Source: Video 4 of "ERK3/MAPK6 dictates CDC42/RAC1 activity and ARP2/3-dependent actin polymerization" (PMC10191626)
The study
The authors ask what the atypical MAP kinase ERK3 (MAPK6) does in the actin cytoskeleton, cell shape and migration of human mammary epithelial and breast cancer cells, mostly by depleting it.

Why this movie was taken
It is part of a live-cell tracking experiment on random motility. Videos 1 and 2 are control cells and Videos 3 and 4 are ERK3-knockdown cells (shRNA); this assignment rests on the caption and file number, as no condition is printed in the frames. The cells are human triple-negative breast cancer MDA-MB231 cells in collagen-coated chambers. Green is GFP fluorescence (the figure legend says GFP, the methods say GFP-actin). Single panel, confocal, 10x objective, one image every 30 min for about 20.5 h (clock printed). Cells were detected and tracked automatically in Imaris; the coloured lines are the tracks, apparently coloured by time (blue early, red late, as in the colour bar under 'Time'). The small pale spots are probably the detection marks. Scale bar 100 µm.

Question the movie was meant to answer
How do individual ERK3-knockdown cells move over about 20 h, in speed, path and net displacement, for comparison with control cells?

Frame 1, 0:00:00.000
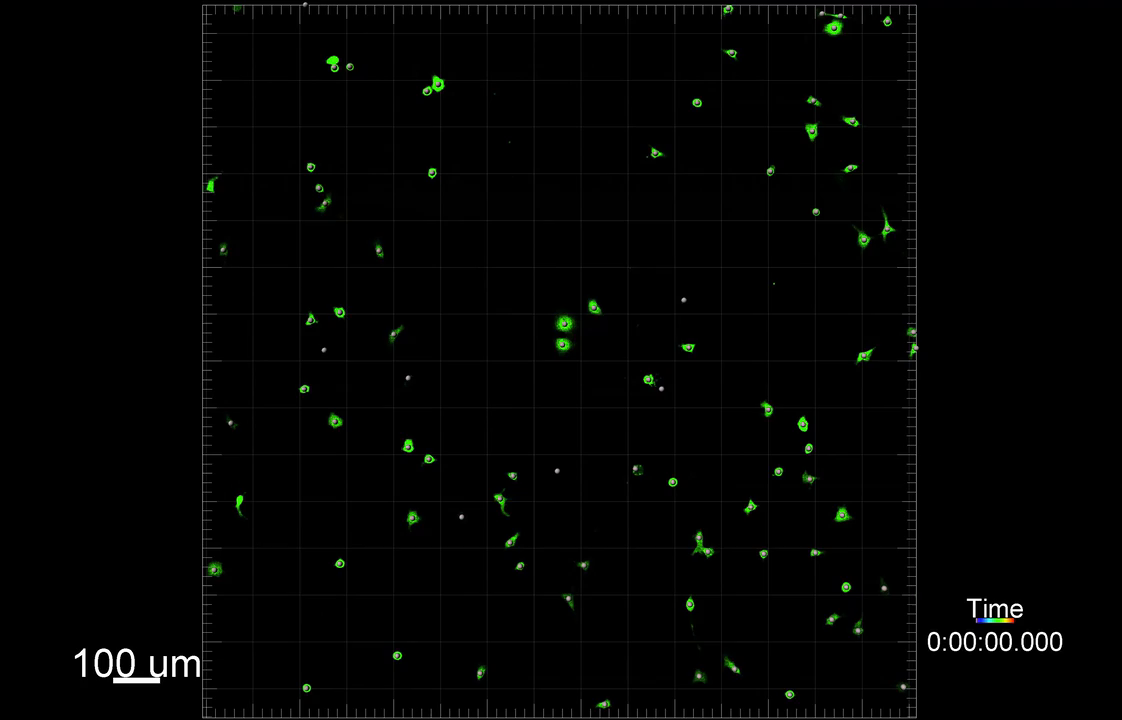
Each MDA-MB231 cell here is a single, mesenchymal-like migrating unit on collagen. In such cells, Rac1 and Cdc42 drive actin assembly, partly through Arp2/3, to push out a leading edge. Integrins grip the collagen, and Rho-driven myosin contraction pulls the rear forward. With no imposed gradient or wound, direction depends on how long each cell keeps one front before repolarising. By file number these cells are ERK3-depleted, so the experiment asks whether losing this atypical MAP kinase alters that cycle, through speed, persistence or net displacement. In an earlier study of the same cell type on collagen, ERK3 depletion made cells more spread and elongated but did not significantly change mean speed (PMC4955959). Only comparison with the control movies can answer it here.

At time zero the cells are attached in varied states. Many are small and compact with a rim of GFP signal, some are broadly spread, and others are polygonal or elongated, including one near the right edge with a long, tapered process. The compact cells could be incompletely spread, poorly adherent, unhealthy or preparing to divide; one frame cannot separate these. Most cells lie well apart, so many should initially move without neighbour contact, although a few pairs are close. GFP varies between cells, and a few detection marks have no visible GFP cell, because expression is too low there or because the mark sits on debris or a dead cell. No tracks exist yet, so shape hints at polarity but says nothing about movement.

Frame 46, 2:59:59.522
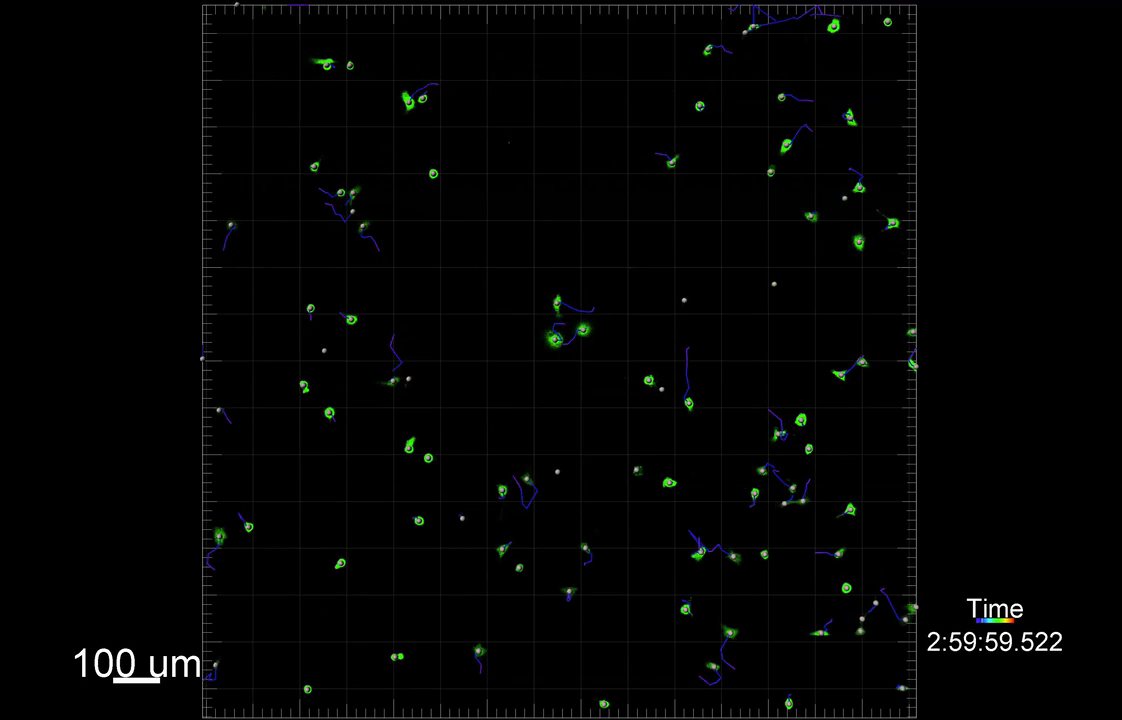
The cells have split into movers and near-stationary cells, which suggests that a stable front, rather than attachment alone, sets who travels. One cell right of centre covers about 120 µm along an almost straight path. It barely moves in the first half hour, lengthens and holds close to 50 µm/h from 0:30 to 2:30, then slows and turns, as expected if it polarised, held one Rac-driven front and then weakened it. Many compact cells hardly shift, though one near the right edge spreads late. The long-tailed cell mostly withdraws its process with little displacement, so elongation alone did not predict travel.

In the central trio, the two large cells curve around each other and the third moves past them. Proximity may be turning them, but independent wandering would look similar.

In the lower right, a cell that stays round for the first hour becomes a doublet by 1:30, and two cells move apart by 2:30; this is probably a division, so some early compactness was probably mitotic rounding. A compact cell near the bottom left also becomes two-lobed by 2 h, but its lobes are still joined at 3 h, so division is less sure. Near the right edge, a spread, pointed cell resolves into two that separate by 2 h without rounding first, which fits overlapping neighbours better than division. No ERK3 effect can be inferred without controls.

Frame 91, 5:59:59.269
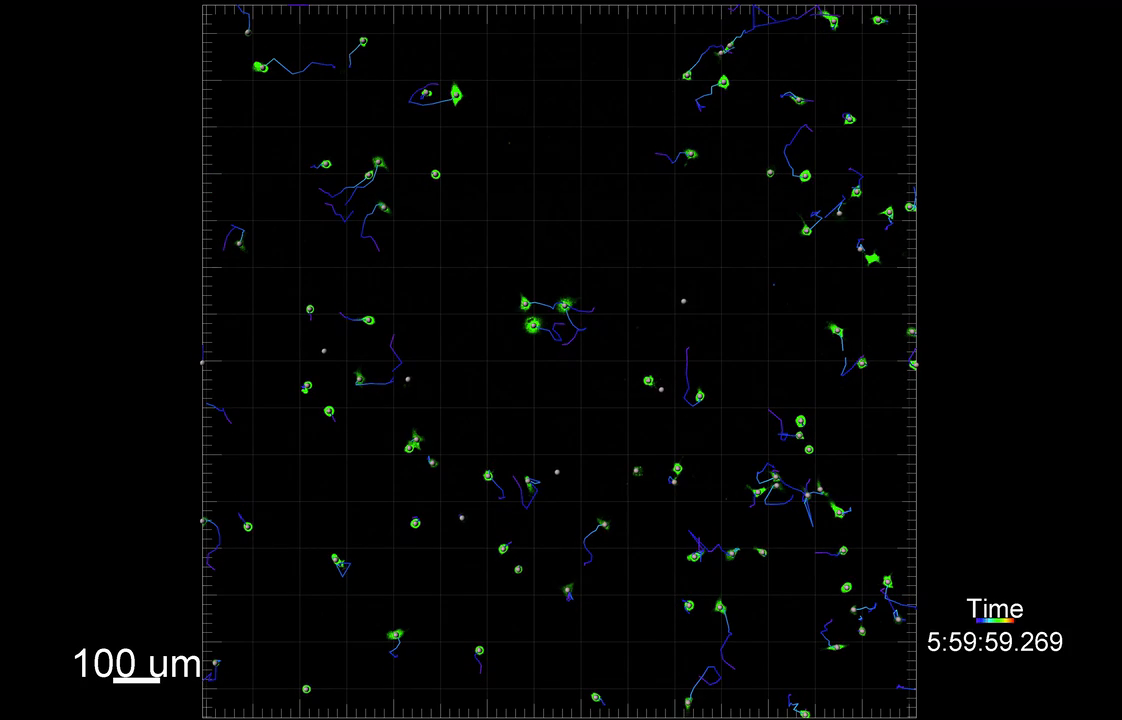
The cells are switching between moving and pausing, so the earlier movers and stationary cells are partly interchangeable states. The fast straight cell turns, ends only about 30 µm away and becomes compact, as expected if it lost its dominant Rac-driven front. Meanwhile, a cell near the upper left travels about 140 µm at a fairly steady pace. It is elongated at 3:00 but compact from about 4:00, so a sustained front, if that drives it, does not need an elongated body.

Nearby, a large cell reverses direction and passes its small neighbour, which barely moves, so proximity did not stop it. The central trio shifts broadly the same way while staying close, which could be mutual influence or chance.

Several compact cells have stayed rounded and in place, too long for ordinary mitosis; weak spreading, unstable polarity or poor viability fits better. Left of centre, though, one cell round at 3:30 is two-lobed at 4:00 and two separate cells by 5:30, probably a division. The two-lobed cell near the bottom left does the opposite: by 3:30 it has a single outline, then spreads and ends about 45 µm away with no second cell emerging. Its lobes may have been a protrusion or an incomplete division.

Several GFP-free marks have not moved in 6 h, so they are more likely debris or dead cells than dim migrating cells, and would bias measured motility downward.

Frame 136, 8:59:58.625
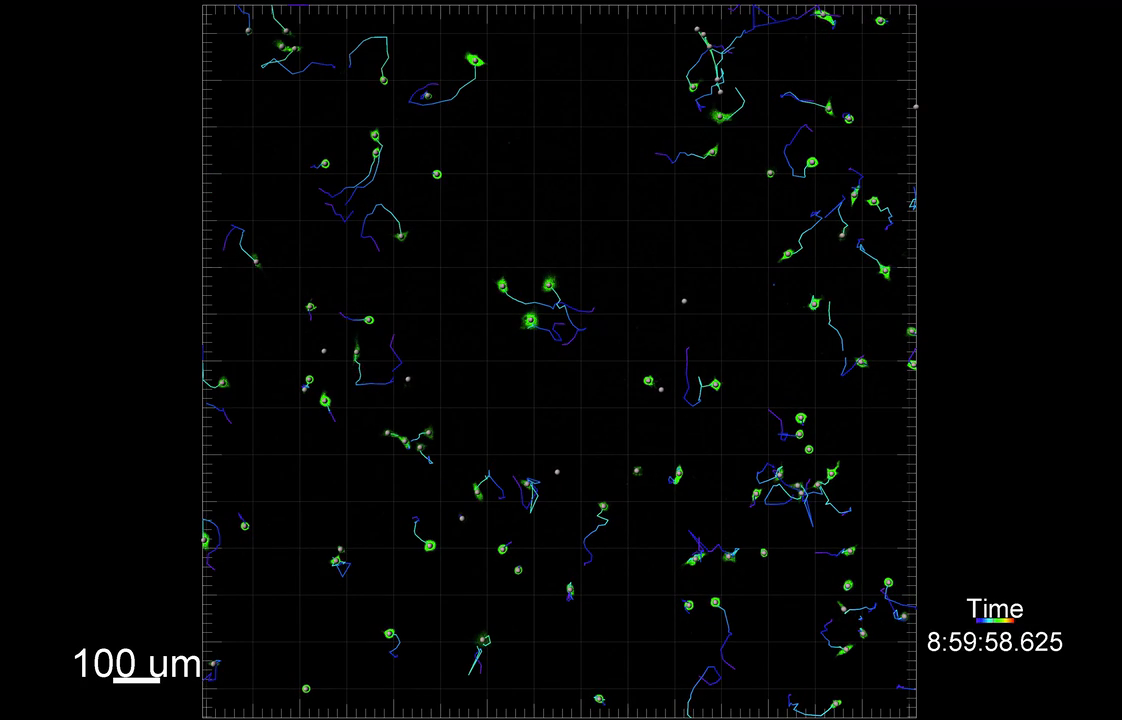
The cells keep repolarising, and some that looked settled resume travel. The formerly fast, straight cell right of centre elongates and doubles back about 40 µm by 7:00, then rounds up by 7:30 and turns aside. It probably rebuilt a front that again proved short-lived. A compact cell left of centre, almost still for 6 h, moves about 55 µm, mostly between 6:30 and 8:30, so not every long-rounded cell lacks the machinery to migrate. Others remain round and fixed.

Near the right edge, one cell extends processes in opposite directions from about 7:00 and stretches to roughly 100 µm while both ends hold, then by 9 h becomes compact at one end. That fits two competing adherent ends, one of which finally released, probably by myosin contraction; spots at both ends may split its track.

Two central cells travel 55–60 µm while the third stays within about 15 µm, weakening the case for coordinated movement. In the upper left, two cells finish nearly the same curved path, perhaps by following, local matrix or chance.

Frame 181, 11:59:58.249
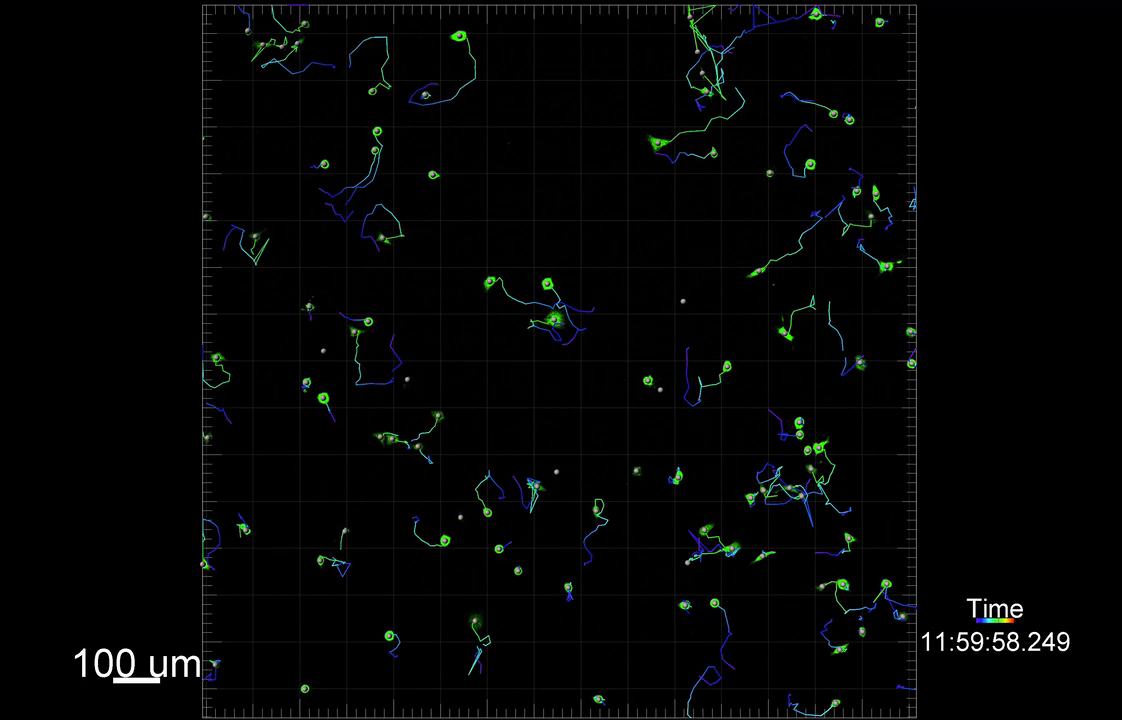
Persistence now differs sharply between neighbouring cells, which probably reflects how long each holds a single protrusive front. In the upper right, a wedge-shaped cell with a broad leading end keeps one heading for about 145 µm, close to 50 µm/h. It passes a small cell that hardly moves. Lower down, a slender cell extends its long track by about 70 µm, lying along its direction of travel.

A third cell on that side moves sideways, puts out several pointed processes by 10:30, then turns roughly at right angles and elongates along the new path. This fits competing fronts, with one winning.

The large central cell holds nearly still until about 10:30, then doubles back about 50 µm. One companion stays in place and the other drifts about 30 µm on its own course, further evidence that the trio moves independently. The two upper-left cells that shared a path have both rounded and stopped.

The formerly fast cell advances about 45 µm while mostly compact, so a rounded outline does not by itself mean that a front has been lost.

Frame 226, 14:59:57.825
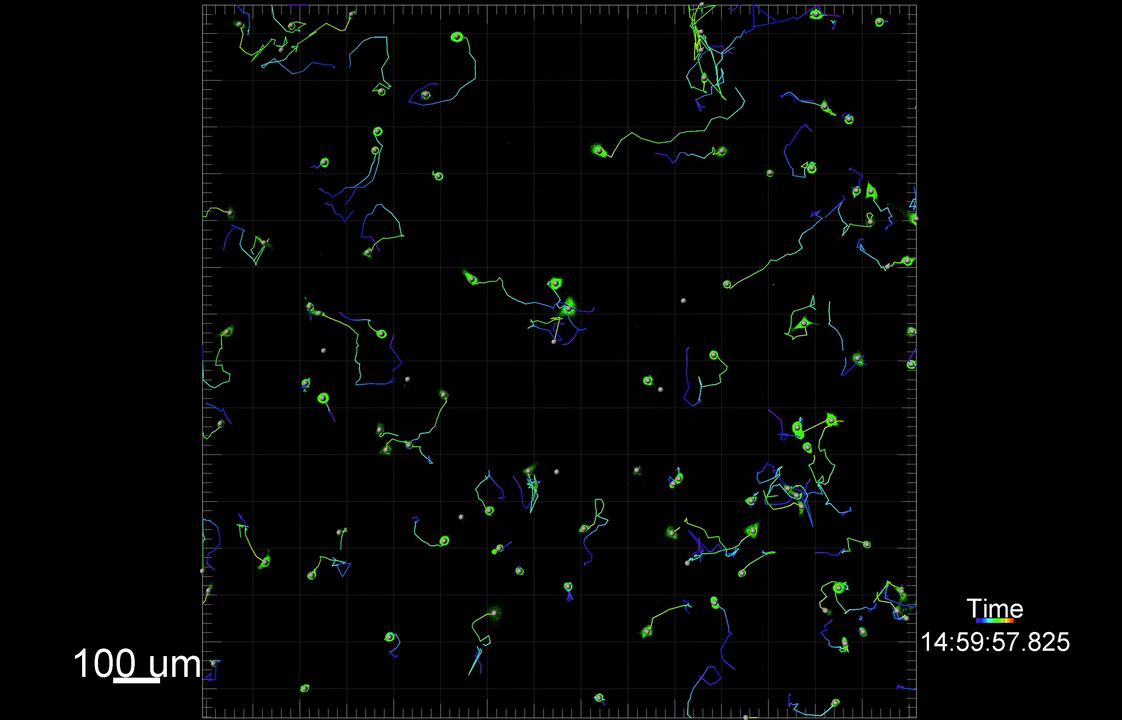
Fronts keep forming and failing, but some cells rebuild or sustain them for hours. The wedge-shaped cell travels another roughly 160 µm of path, still close to 50 µm/h, and bends its heading without stopping. This suggests that it steers one long-lived front rather than replacing it.

By contrast, the slender cell covers about 70 µm, mostly before 14:00, then becomes compact and stalls. The cell that had turned at right angles elongates further by 12:30, then withdraws, doubles back about 40 µm and becomes many-pointed. Its apparent winning front was therefore short-lived, probably reopening competition among protrusions.

Low in the field, a compact cell that had stayed within about 20 µm for 12 h suddenly moves about 100 µm, so even very long rest can be reversible. A nearby round cell, still for about six hours, becomes two-lobed at 15:00, probably the start of a division, so some of this resting ends in mitosis rather than travel. The rounded upper-left pair stays put.

Some long straight links, including one from the large central cell to a GFP-free mark, are probably tracking errors that would inflate measured speed.

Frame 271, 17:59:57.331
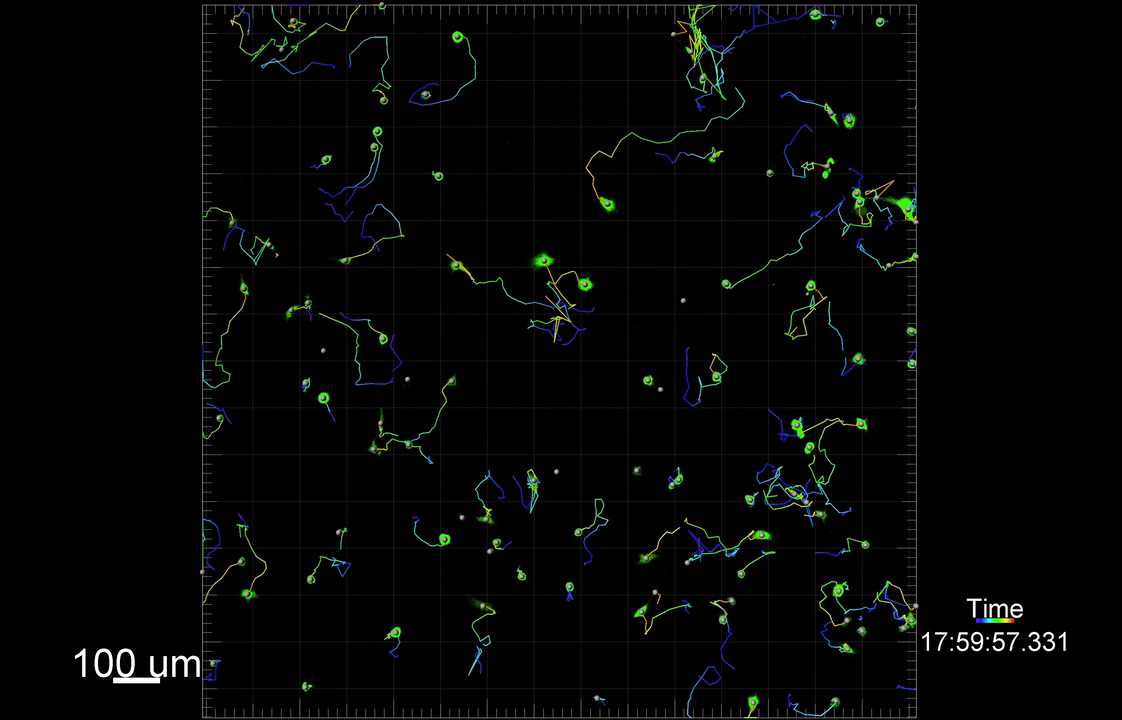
The protrusion cycle shows most clearly in the many-pointed cell on the right. By 16:00 it has resolved into a spindle a little over 100 µm long, supporting the idea of competing protrusions. By 17:00 its lower end has withdrawn. By 18:00 it is compact roughly 80 µm from where it was at 15:00, but it has also drawn back from its upper tip and turned off the spindle's axis. Probably the upper adhesions held while myosin contraction freed the rear, then that front collapsed too and a new direction took over.

The wedge-shaped cell covers another 140 µm or so, at nearly the same average speed, but curves until its sideways heading is partly reversed. Its front is durable, yet its direction is not fixed, so net displacement grows less than path length.

Low in the field, the round cell that became two-lobed at 15:00 is two spread cells by 16:30, nearly 50 µm apart at 18:00. This is probably a completed division, with the daughters re-adhering and moving off separately.

Two central cells meet between 16:30 and 17:00, then separate; neighbour repulsion or independent wandering could explain this. The formerly fast cell rests until about 17:00, then moves back roughly 50 µm. The slender cell and the rounded upper-left pair remain nearly still.

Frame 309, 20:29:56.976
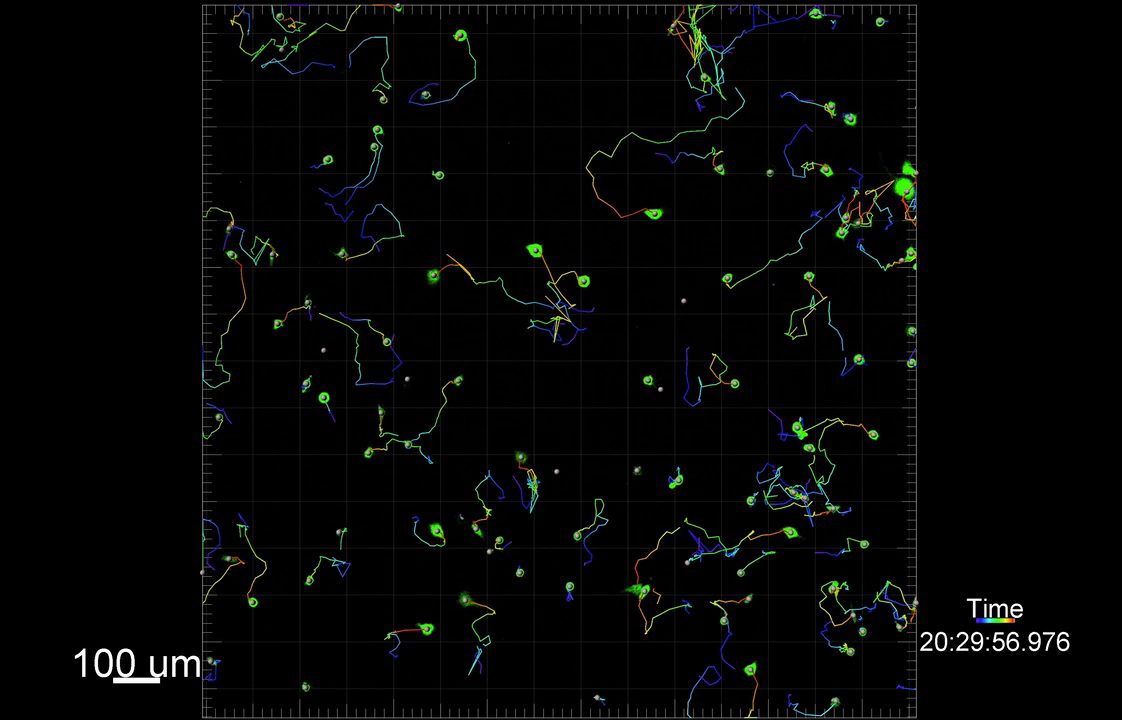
At the end of the recording the cells still alternate between steady travel and rest. The wedge-shaped cell covers another 115 µm or so, about 47 µm/h, and now heads fully back sideways. It is probably steering one durable front, so its average speed stays nearly constant while its net displacement shrinks.

In the lower left, the cell that was two-lobed early and drifted about 45 µm between 3 and 6 h has since ended almost where it began, rounding up for most of that time. After 19:00 it polarises and moves nearly 70 µm at similar speed, so a long rest can end abruptly even this late. The formerly fast cell does the opposite, moving about 40 µm by 19:00 and then stopping. The slender cell and the rounded upper-left pair remain nearly still.

Low in the field, two cells, one of them the compact cell that set out after 12 h, approach from opposite sides and meet by about 20:00, forming one spread patch at 20:30. They show no prompt repulsion, although contact and overlap cannot be separated at this resolution.

This mixture describes presumed ERK3-depleted cells; attributing any of it to ERK3 loss still requires the controls.

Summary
These MDA-MB231 cells migrate as individuals. In such cells, Rac-driven actin assembly extends a front, adhesions grip the collagen and myosin frees the rear; with no imposed cue, a path reflects how long each front lasts. By 3 h, one cell had travelled about 120 µm while many others had hardly moved. From 6 to 9 h, several movers paused or doubled back, and some resting cells set off, so the two states are partly interchangeable. Between 9:00 and 20:30, a wedge-shaped cell kept moving at roughly 47–53 µm/h on average while its heading curved back. A neighbouring slender cell stalled after 14:00. A many-pointed cell became a spindle by 16:00 and compact by 18:00, probably through competition between fronts, rear release and then loss of the remaining front. Some round cells probably divided: doublets at 1:30, 4:00 and 15:00 each became two separate cells. Others stayed compact and nearly fixed throughout, although some left long rests after 12 and 19 h. The actin, Rac and myosin steps are inferred; at 10x, only cell shape and position are visible.

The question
The movie answers this partly. Presumed ERK3-knockdown cells move intermittently and very unequally. Sustained runs approach 50 µm/h, whereas about a quarter of the GFP cells that could be followed throughout stay within 25 µm of their start. Paths include straight runs, reversals and loops, so net displacement often falls well below path length: from 12:00 to 20:30, the wedge-shaped cell travels about 420 µm but ends only about 150 µm away. The 6:00, 12:00, 15:00 and 20:30 frames show this best. Measured the same way, median path speed is about 10 µm/h here and 9 in Video 3, against about 11 in control Videos 1 and 2, and all four contain both long runs and fixed cells. That small difference is not convincing: more than half of the field is shared by the two control videos, the control fields hold more cells, and links between neighbours inflate speed. Depletion therefore does not abolish migration, if the assignment and knockdown hold, and no clear change in speed can be claimed from these movies. In an earlier study of this cell line on collagen, ERK3 depletion increased spreading and elongation without significantly changing speed (PMC4955959). A firm answer needs independent fields and tracks cleared of GFP-free marks and false links.

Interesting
1. The wedge-shaped cell curves without a lasting slowdown (9:00–20:30). It may bias one durable front sideways rather than build a new one. I am confident of the path, less so of the mechanism. Faster, high-magnification imaging of actin and a Rac biosensor would test it.

2. Long rest can end in travel or in division. A compact cell low in the field ran about 100 µm after 12 h almost in place; one at lower left, which had drifted early and then gained almost no ground from 6 to 19 h, ran nearly 70 µm; a third, round for about six hours, became two cells after 15:00. Cell-cycle stage, delayed adhesion or chance polarisation could be the trigger. I am confident of the switches, unsure of the cause. A cell-cycle reporter with paxillin imaging could separate these, and matched controls would show whether ERK3 matters.

3. Two upper-left cells share a curved path, round up by 12:00 and remain side by side to 20:30. They might be sisters, follow one another or have met unfavourable matrix; chance is possible. The pattern is clear, but it is one pair. Lineage tracking, collagen imaging and comparison with randomly paired tracks would test this.

